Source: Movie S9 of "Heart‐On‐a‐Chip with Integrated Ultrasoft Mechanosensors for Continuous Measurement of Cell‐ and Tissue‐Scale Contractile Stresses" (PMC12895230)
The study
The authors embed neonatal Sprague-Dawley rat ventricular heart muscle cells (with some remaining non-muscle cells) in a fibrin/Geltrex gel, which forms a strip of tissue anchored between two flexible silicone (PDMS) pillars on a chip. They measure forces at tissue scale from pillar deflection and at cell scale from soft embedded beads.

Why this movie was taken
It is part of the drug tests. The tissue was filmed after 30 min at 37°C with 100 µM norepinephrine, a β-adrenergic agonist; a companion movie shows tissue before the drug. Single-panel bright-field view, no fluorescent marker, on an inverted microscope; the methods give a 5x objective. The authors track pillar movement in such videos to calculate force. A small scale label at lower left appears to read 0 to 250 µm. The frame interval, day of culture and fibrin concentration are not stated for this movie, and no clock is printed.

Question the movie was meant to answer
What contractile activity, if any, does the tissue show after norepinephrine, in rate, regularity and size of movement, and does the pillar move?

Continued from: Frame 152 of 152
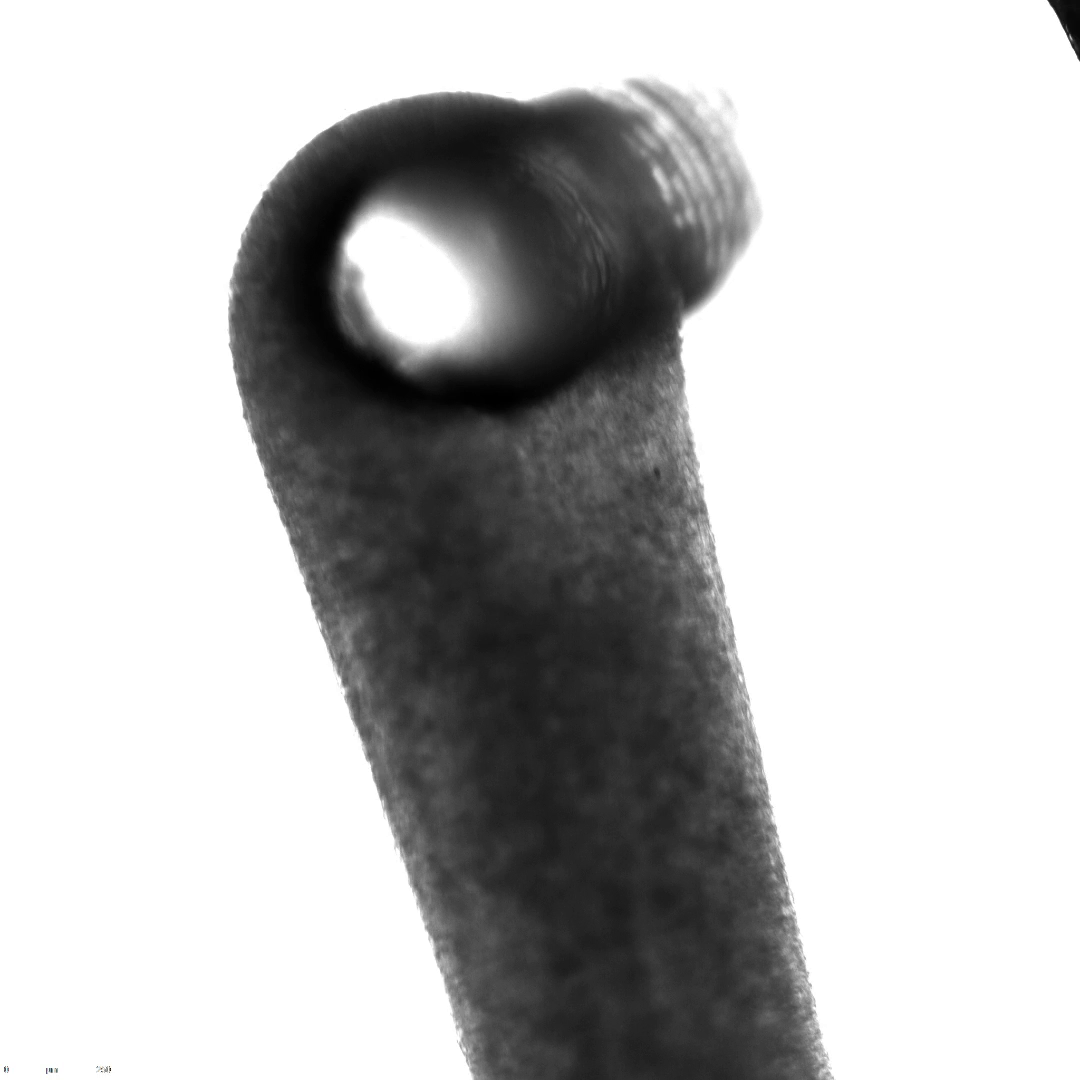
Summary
Coupled heart muscle cells pull as one strip on a flexible pillar. Probably, a spontaneous action potential spreads through the tissue, calcium lets myosin engage actin, and matrix and cell junctions carry the force to the post. As calcium falls, pillar recoil helps re-lengthen the strip. Bright field shows only the movement, so the electrical and calcium steps are inferred.

Thirty minutes into norepinephrine, the strip rests at frames 1–3, then starts beats near frames 4, 29, 63, 93, 122 and 152. Each of the five completed twitches lasts about five or six frames, moves cap and pillar roughly 30–35 µm toward the out-of-view anchor, and returns to essentially the same resting position (frames 1, 68, 118). The intervals are about 25, 34, 30, 29 and 30 frames. The sixth beat is still rising at frame 152. One beat, the second, comes early; recruitment and relaxation look steady.

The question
The movie answers clearly that the treated tissue contracts and moves the pillar: compare rest (frames 1, 68, 118) with near-peak shortening (frame 32). Rate and regularity are answered partly. Six onsets average about 30 frames apart and, apart from the early second beat and the pause after it, are nearly even, without sustained acceleration; beats per minute need the frame interval. Movement size is repeatable at roughly 30–35 µm, if the scale label is read correctly and allowing for few frames per upstroke. Force cannot be read without pillar stiffness.

This movie alone does not show whether norepinephrine changed anything. The paper's pre-drug movie shows only four beats in 150 frames, with gaps of about 25, 45 and 53 frames and pillar travel near 14 µm. Faster, larger and steadier beating here fits β-adrenergic stimulation. But it is one movie of each condition, not shown to be the same tissue, and equal frame timing is assumed.

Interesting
First, the second beat comes four or five frames early and the next gap makes up for it, so the other beats keep a pace of 29–30 frames. An extra focus that did not reset the main pacemaker would explain this; in murine ventricular cultures the site of spontaneous activity does switch often (PMC9541716). Sure of the timing, unsure of the cause, with one such beat. Longer recording with voltage mapping would test it. Twitch size barely changed after either gap.

Second, the outer cap and the muscle farther down the strip start moving before the pillar's opening does (frames 93, 122, 152), and the far muscle also relaxes first (frames 65, 125). Activation arriving from beyond the field, or slack and viscous lag near the post, could do this. Sure of the order, unsure of the reason. A dark spot just below the post moves about two-thirds as far as the post, and displacement declines gently beyond it, which fits distributed shortening. Faster filming with both pillars in view and calcium imaging would separate these.

Third, the tissue rests for over four-fifths of each cycle, without visible aftercontractions despite the high dose. Receptor desensitization, α-adrenergic effects or good calcium handling could contribute. Sure of the pauses, unsure of the cause. A dose and time series with β- or α-blockers and calcium imaging would separate them.

